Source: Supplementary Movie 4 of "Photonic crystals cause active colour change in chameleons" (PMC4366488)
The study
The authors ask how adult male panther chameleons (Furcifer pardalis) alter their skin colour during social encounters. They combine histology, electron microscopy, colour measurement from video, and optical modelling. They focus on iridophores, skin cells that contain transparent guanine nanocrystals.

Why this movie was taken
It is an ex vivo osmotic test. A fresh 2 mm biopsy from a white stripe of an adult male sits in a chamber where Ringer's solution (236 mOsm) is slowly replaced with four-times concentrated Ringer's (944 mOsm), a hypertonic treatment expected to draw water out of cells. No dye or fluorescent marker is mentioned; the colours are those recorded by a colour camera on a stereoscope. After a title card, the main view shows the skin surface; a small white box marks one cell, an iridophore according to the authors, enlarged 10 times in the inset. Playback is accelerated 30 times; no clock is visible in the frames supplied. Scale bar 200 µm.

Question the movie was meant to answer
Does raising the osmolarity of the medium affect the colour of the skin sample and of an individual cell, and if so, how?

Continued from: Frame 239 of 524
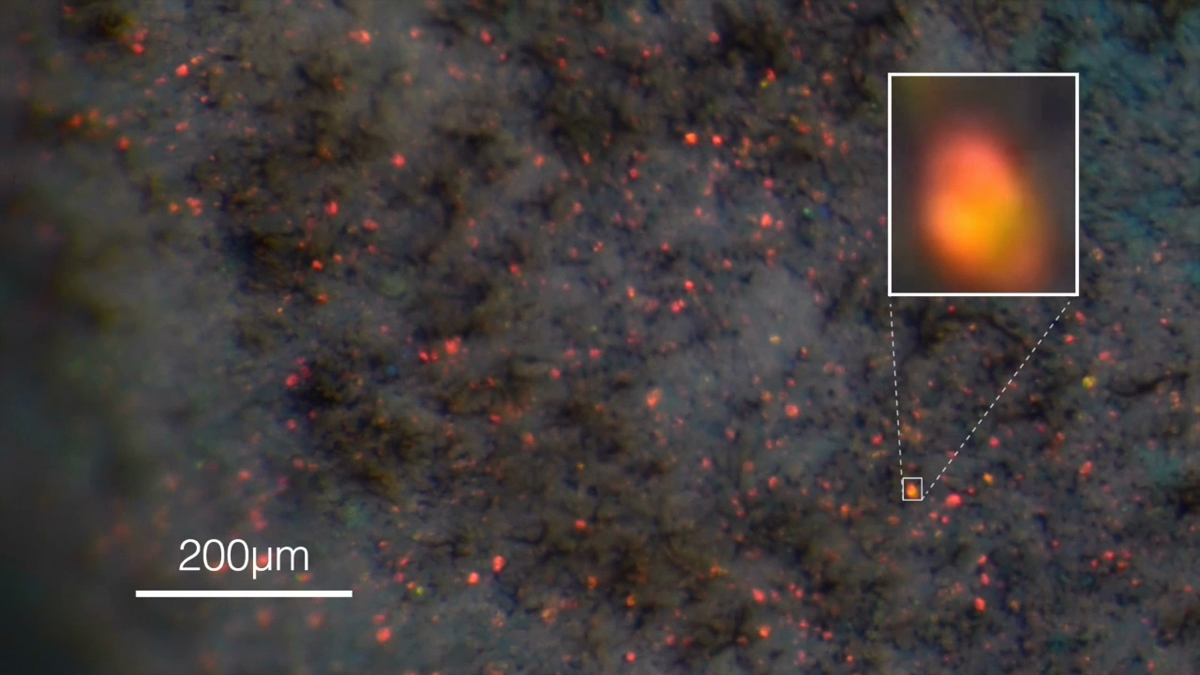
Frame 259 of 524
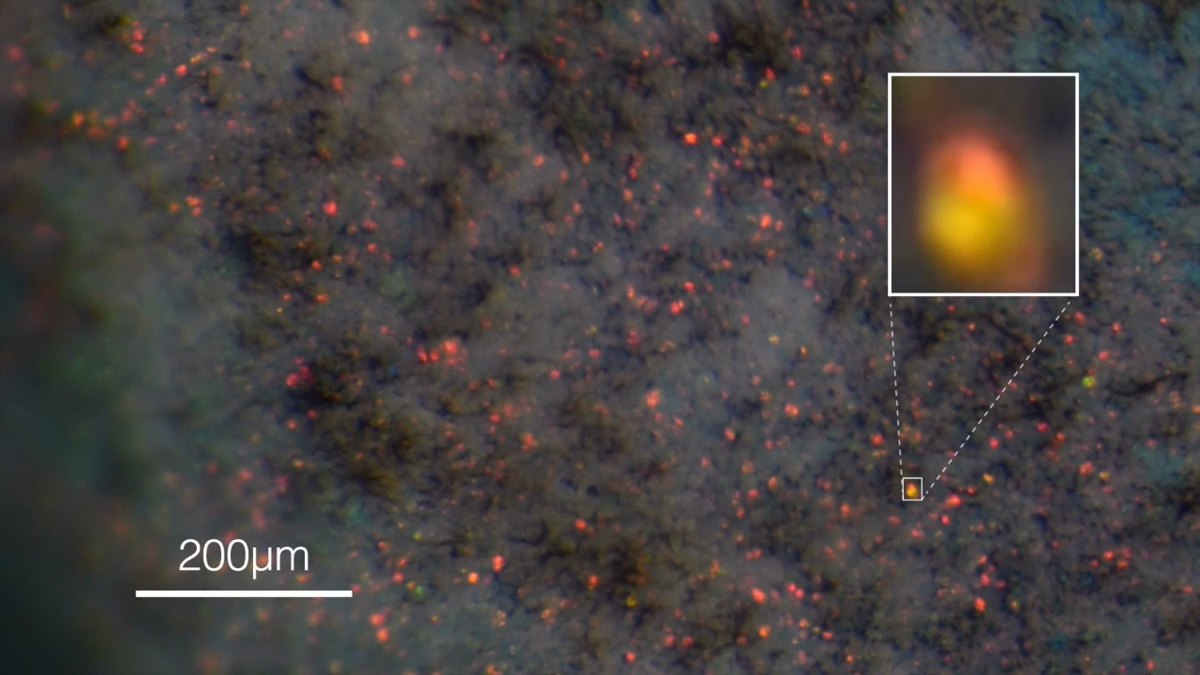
The selected iridophore is now clearly retuning toward shorter wavelengths, probably because water loss is drawing its guanine crystals closer together. Over roughly 20 seconds of tissue time, its yellower end passes steadily from yellow-orange to yellow with a slight green tinge. The redder end lags: it remains red-orange, but yellow and orange spread into its margin, leaving a smaller red cap. The cell barely drifts and the skin stays as sharp, so tilt and focus explain less of the shift than at frame 239. A nearby yellow cell turns yellow-green and some red cells look more orange, which supports a shared osmotic cause, although many remain red.

The dark patches of presumed melanophores now begin to pale, reflecting about a fifth more light, and the skin as a whole brightens by about a tenth. The paling is nearly neutral in hue and is strongest over the dark bands, so a brighter lamp is unlikely. Melanin may be withdrawing from melanophore processes, or shrinking tissue above them may be scattering more light. Either would change brightness but would not by itself carry the selected cell's hue through yellow.

The cell's bright area falls by about a quarter, more than this hue shift would suggest from lattice tightening alone, so part of the cell has probably dimmed or tilted away.

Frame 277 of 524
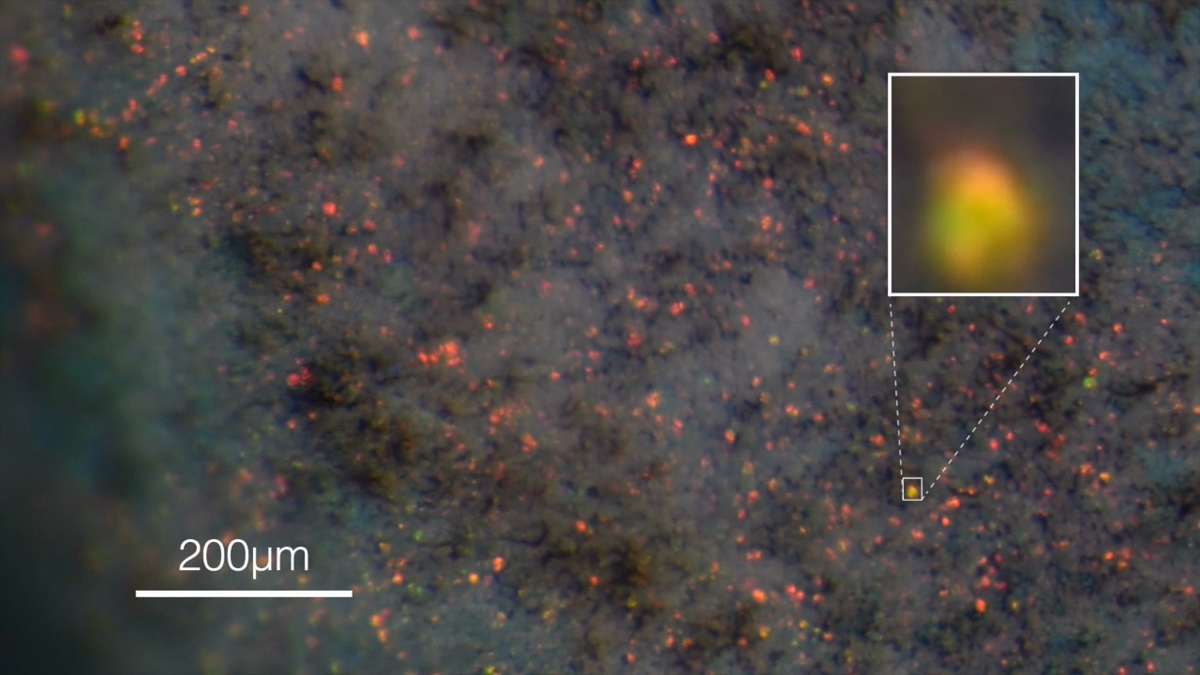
The selected iridophore keeps retuning toward shorter wavelengths, and one part of it now reflects green. Over another 20 seconds or so of tissue time, a green flank emerges from the yellow end and strengthens steadily, while the red-orange cap shrinks and turns orange. Continued water loss is probably drawing the guanine crystals closer together throughout the cell, with each region moving from its own starting spacing. Green, yellow and orange regions now coexist, so the two-domain picture I gave earlier was too simple. The cell's bright area keeps contracting and its yellow region dims although the surrounding skin stays sharp, so some regions may be losing crystal order or tilting away; disorder alone would not explain the progressive hue shift.

The response is spreading. At the biopsy's far side, a red-orange cell turns yellow-green and diffuse grey tissue turns blue-green, though most bright cells remain red to orange. Red and orange spots also become more numerous since frame 239; some may be lattices tightening from near-infrared into visible reflection.

The presumed melanophore patches continue to pale, more than the surrounding skin. Melanin withdrawal could cause this and uncover some of the new red cells, but stronger scattering from overlying tissue could do the same.

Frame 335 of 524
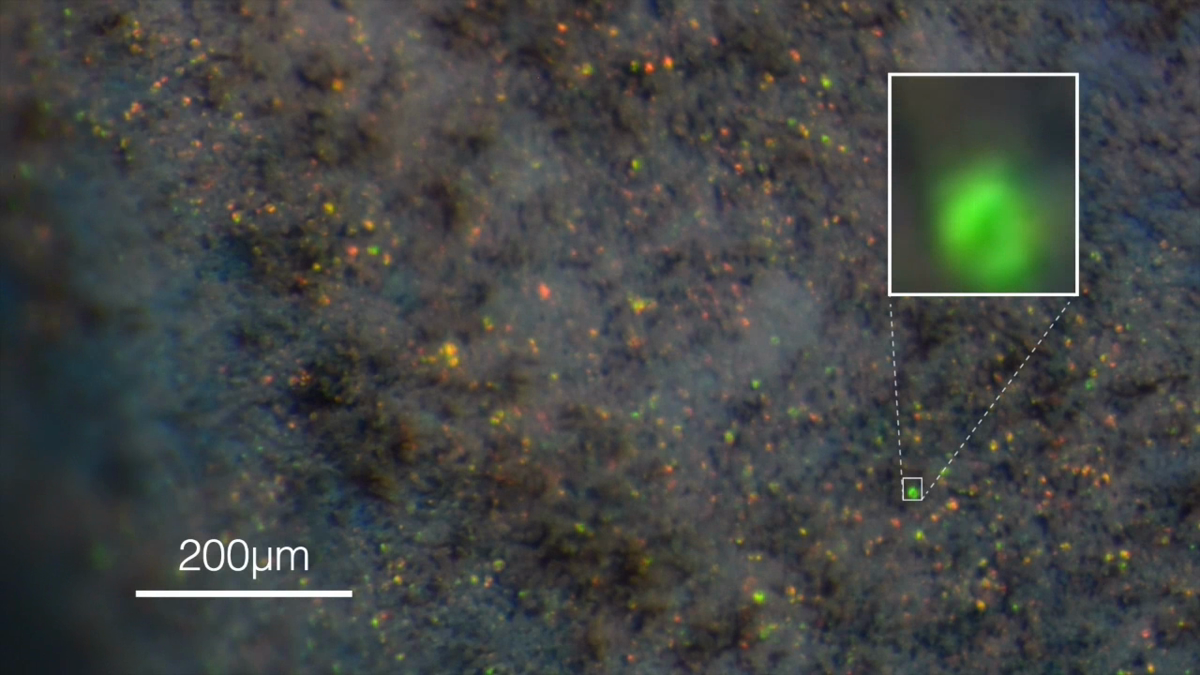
The osmotic response has become widespread, and the selected iridophore now reflects green throughout. Over roughly a minute of tissue time its orange cap turns yellow, then the whole cell passes through yellow-green to green. The fastest visible hue change fills the middle of the interval, followed by a slower move toward cooler green. This slowing need not mean slower water loss, since camera hue does not track wavelength evenly.

Red to green implies a fall of very roughly 15% in reflected wavelength. Losing water should also concentrate the cytoplasm and raise its refractive index, which alone would push the other way, so tightening of the guanine lattice probably dominates. The strong, saturated green argues against a general loss of crystal order. In day geckos too, dehydration shifts structural green skin to dark blue (PMC4021644).

Many formerly red neighbours are now orange, yellow or green, though a few stay red, so many laggards were delayed rather than unresponsive. The blue-green tissue toward the edges also becomes bluer. The presumed melanophore patches reach their palest early in the interval, over 40% brighter than at frame 239, and then begin to darken again. Melanin may therefore be moving, or the tissue above may be changing its scattering, but the selected cell keeps shifting the same way through both the paling and the darkening, so neither explains its sweep. It also barely moves.

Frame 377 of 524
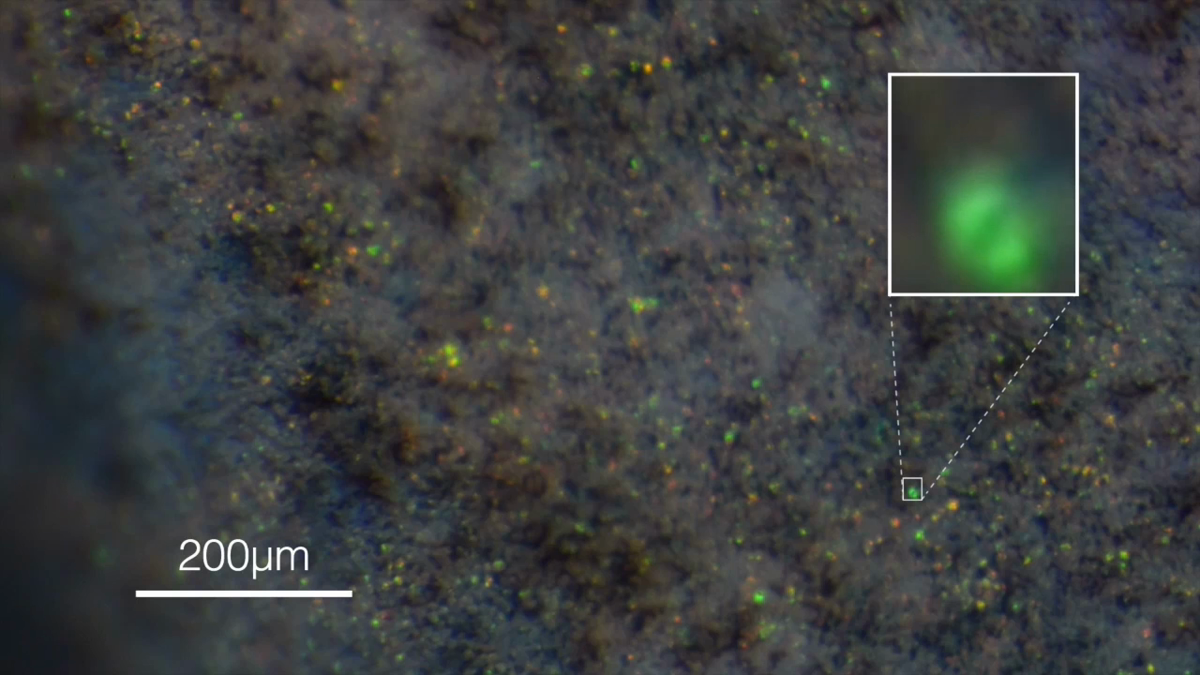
The selected iridophore continues toward shorter wavelengths, but more slowly. Over roughly 45 seconds of tissue time its vivid, slightly yellowish green becomes a cooler, paler green, and its last yellowish margin fades. Further water loss is probably still tightening the guanine lattice, and the paleness could mean that its reflection now reaches the camera's blue channel.

The cell also dims and darker bands divide it into bright lobes, building gradually while its position holds. Domains may be tightening unequally, or the shrinking cell may be buckling and tilting some crystals away. This reopens a modest loss of order, which I discounted at frame 335, though disorder alone would not explain the continued hue shift.

The slower cells are catching up: most remaining red cells turn orange, and many orange or yellow ones turn yellow-green or green. Their staggered but same-direction shifts strengthen the case for a shared osmotic cause. The skin darkens by slightly under a tenth, and the presumed melanophore patches by about a tenth, so about half of their earlier paling is now undone. Melanin spreading back, or overlying reflectors sending back less visible light, could each explain that; the frames cannot separate them.

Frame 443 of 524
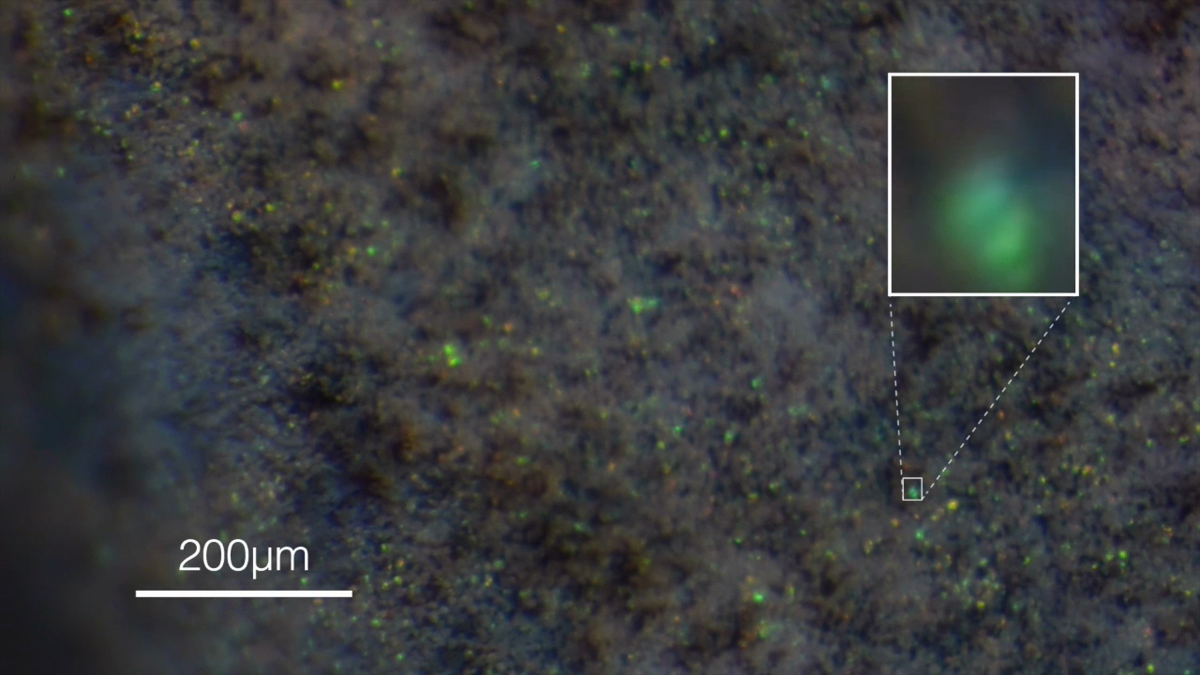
The selected iridophore is still retuning, now from green toward blue-green, and its parts are separating again. Over roughly 70 seconds of tissue time, one lobe becomes steadily more blue-green while the other stays green, with a dark band between them. Continued water loss is probably tightening the guanine lattice unevenly, so this cell keeps internal differences in spacing even late in the sweep.

The cell also dims progressively while barely moving. Concentrating cytoplasm would reduce its refractive-index contrast with guanine and weaken reflection, as could some loss of crystal order or a slow loss of focus; the frames cannot separate these.

Neighbours follow the same direction: many orange or yellow cells turn yellow-green or green, and one bright green cell becomes a dimmer blue-green. A few stay orange-red, so the response is still not synchronous. The whole skin darkens slightly and the presumed melanophore patches darken with it, keeping their present layout. That could be melanin spreading or weaker reflection from the cells above; in day geckos, complete dehydration turned the iridophore layer transparent and revealed the melanophores beneath (PMC4021644). Added melanin would not explain these hue shifts.

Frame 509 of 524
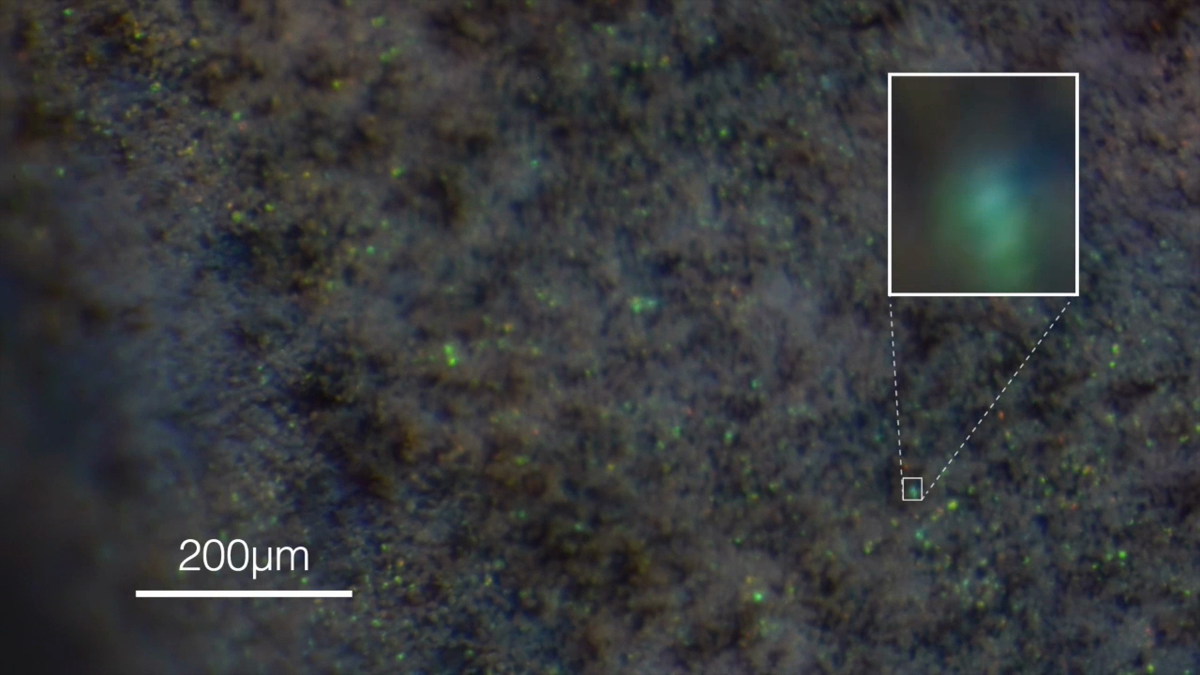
The selected iridophore continues into blue-green, and its lagging part now follows. Over roughly 70 seconds of tissue time, the leading lobe becomes pale cyan while the green lobe turns blue-green and dims, leaving green mainly at the margins. The trailing lobe now shows about the hue that the leading one had at frame 443, and the dark band between them fades, so their separation looks like a lag of a little over a minute between regions whose guanine lattices are still tightening as water leaves. The gap has not closed, because both lobes have moved on by a similar amount. Adjoining tissue turns deeper blue, perhaps another iridophore or part of this one tuned to shorter wavelengths.

Neighbouring yellow cells turn yellow-green or green, while a few orange-red ones persist. Many bright cells fade, which fits lower refractive-index contrast or lost order, although focus could contribute. The presumed melanophore patches keep their layout and darken only slightly.

The red-to-blue-green sweep supports osmotic tuning of a crystal lattice, without a clear plateau yet. It does not measure crystal spacing, test reversibility or show that living males use water movement.

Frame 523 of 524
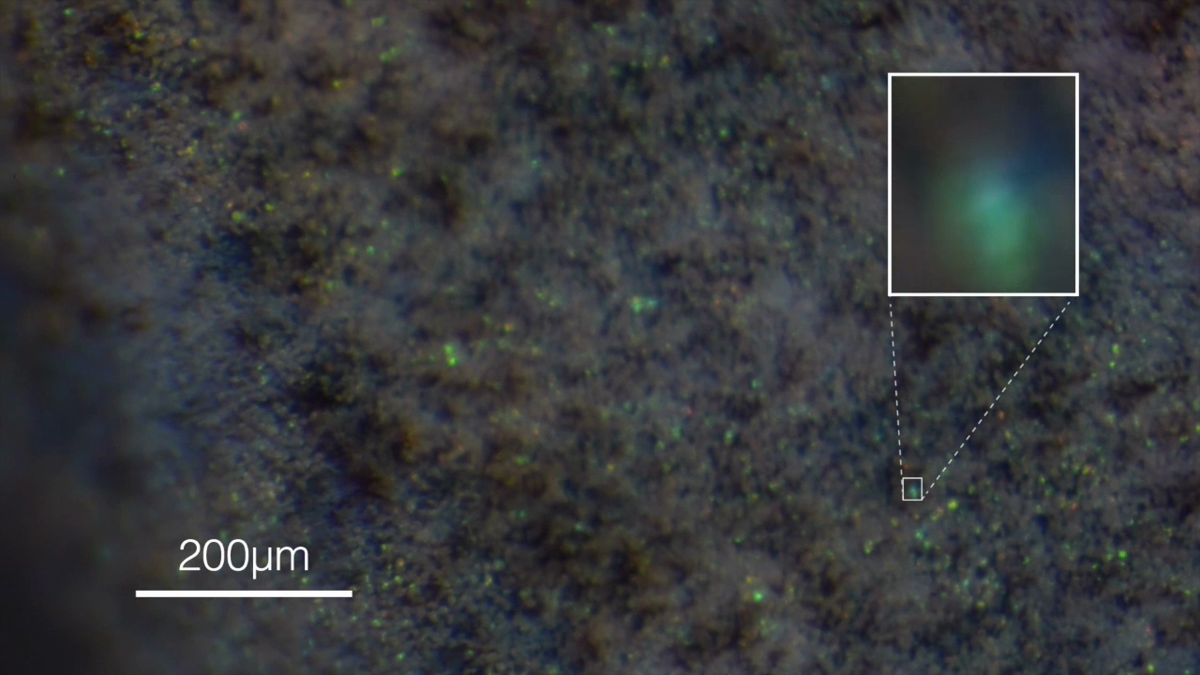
The selected iridophore keeps its blue-green reflection over these last 15 seconds or so of tissue time. Its paler cyan lobe and greener margin hold their arrangement. Any remaining hue drift runs in the same direction as before, but it is slight and little larger than flicker. The spacing of its guanine crystals therefore probably changed little, and slow water loss may simply be continuing, so no plateau is shown. The neighbouring green, yellow-green and few orange-red cells also keep their hues, so the skin ends with its iridophores still tuned differently. The presumed melanophore patches hold steady too.

Overall, raising osmolarity was accompanied by a red to blue-green shift within one cell and same-direction shifts in many neighbours. Water loss tightening a guanine lattice explains this better than melanin movement or disorder alone: the dark patches first paled and then darkened again, whereas the hue moved one way throughout. With no return to normal Ringer's shown, reversibility remains untested, and the living male may control crystal spacing by another route.

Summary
Iridophores colour the skin by reflecting light from guanine nanocrystals, and when these form a regular lattice, closer spacing shifts reflection toward shorter wavelengths. Hypertonic Ringer's should draw water out and tighten that lattice. Times assume 25 frames per second and count from the skin's appearance at frame 153; the record then spans about 7.5 minutes of tissue time.

The selected cell stayed red-orange through frame 189 (under a minute), then shifted convincingly toward yellow by frame 231 (about 1.5 minutes). Green emerged on one flank by frame 277 (2.5 minutes) and filled the cell by frame 335 (3.6 minutes). The sweep then slowed, reaching blue-green by frame 509 (about 7 minutes), dimmer and with little further change through frame 523. Neighbours moved the same way at different times, ending mostly green or yellow-green, with a few orange-red. The dark patches of presumed melanophores did not stay constant: they paled by over 40% between frames 239 and 300, then darkened most of the way back. The selected cell's hue moved one way through both phases, so neither melanin withdrawal nor spreading explains its sweep.

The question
Yes, going by the stated treatment: as osmolarity rose, the selected cell went from red-orange (frame 161) through yellow-orange (239) and green (335) to blue-green (523), and many neighbours shifted the same way. The skin brightened and gained red and orange spots up to about frames 277–300, then darkened and lost its red speckling.

The movie shows the direction of change clearly but establishes its cause only partly. Tightening of a guanine lattice by water loss is the best explanation: the authors' simulation (Supplementary Movie 5) gives orange, yellow, green and blue-green in the same order as the lattice parameter falls from about 460 to 350 nm, and dehydration also shifts gecko structural green to dark blue (PMC4021644). Yet crystal spacing is not seen here. No osmolarity readout, isotonic control or return to normal Ringer's is shown, so dose dependence and reversibility remain open. Nor does it show that living males use osmotic water movement; an excited male (Supplementary Movie 1) goes from green to yellow, the opposite direction.

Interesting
Regions of the selected iridophore retuned unequally: green, yellow and orange coexisted at frame 277, and late on one lobe trailed the other by a little over a minute. Its bright area also nearly halved between frames 239 and 277, more than this hue shift would suggest from lattice tightening alone. One cell may hold several crystal domains, some tilting away or dimming. I am moderately confident, since two adjoining cells are possible; a membrane dye with microspectroscopy, then electron microscopy of the same cell, would decide.

The dark patches paled and darkened while the iridophores retuned. Melanin may have withdrawn and returned, or overlying iridophores may have scattered more light and then turned more transparent, as fully dehydrated gecko iridophores do (PMC4021644). New red spots could likewise be uncovered cells or lattices tightening from near-infrared. Infrared imaging, and tracking melanin granules at high magnification, would separate these.

Neighbours responded at different times, and a few stayed orange-red. Starting spacing, water permeability or solution delivery could differ; single-cell spectra alongside a perfused tracer would separate these.

Diffuse blue-green tissue near one edge became bluer by frame 335, then dull violet-grey by frame 523. Its reflection may have passed into the ultraviolet, exposing weaker background colour. This is speculative, because lost crystal order or focus could also dull it. Ultraviolet-sensitive spectroscopy during exchange and washout would test it.

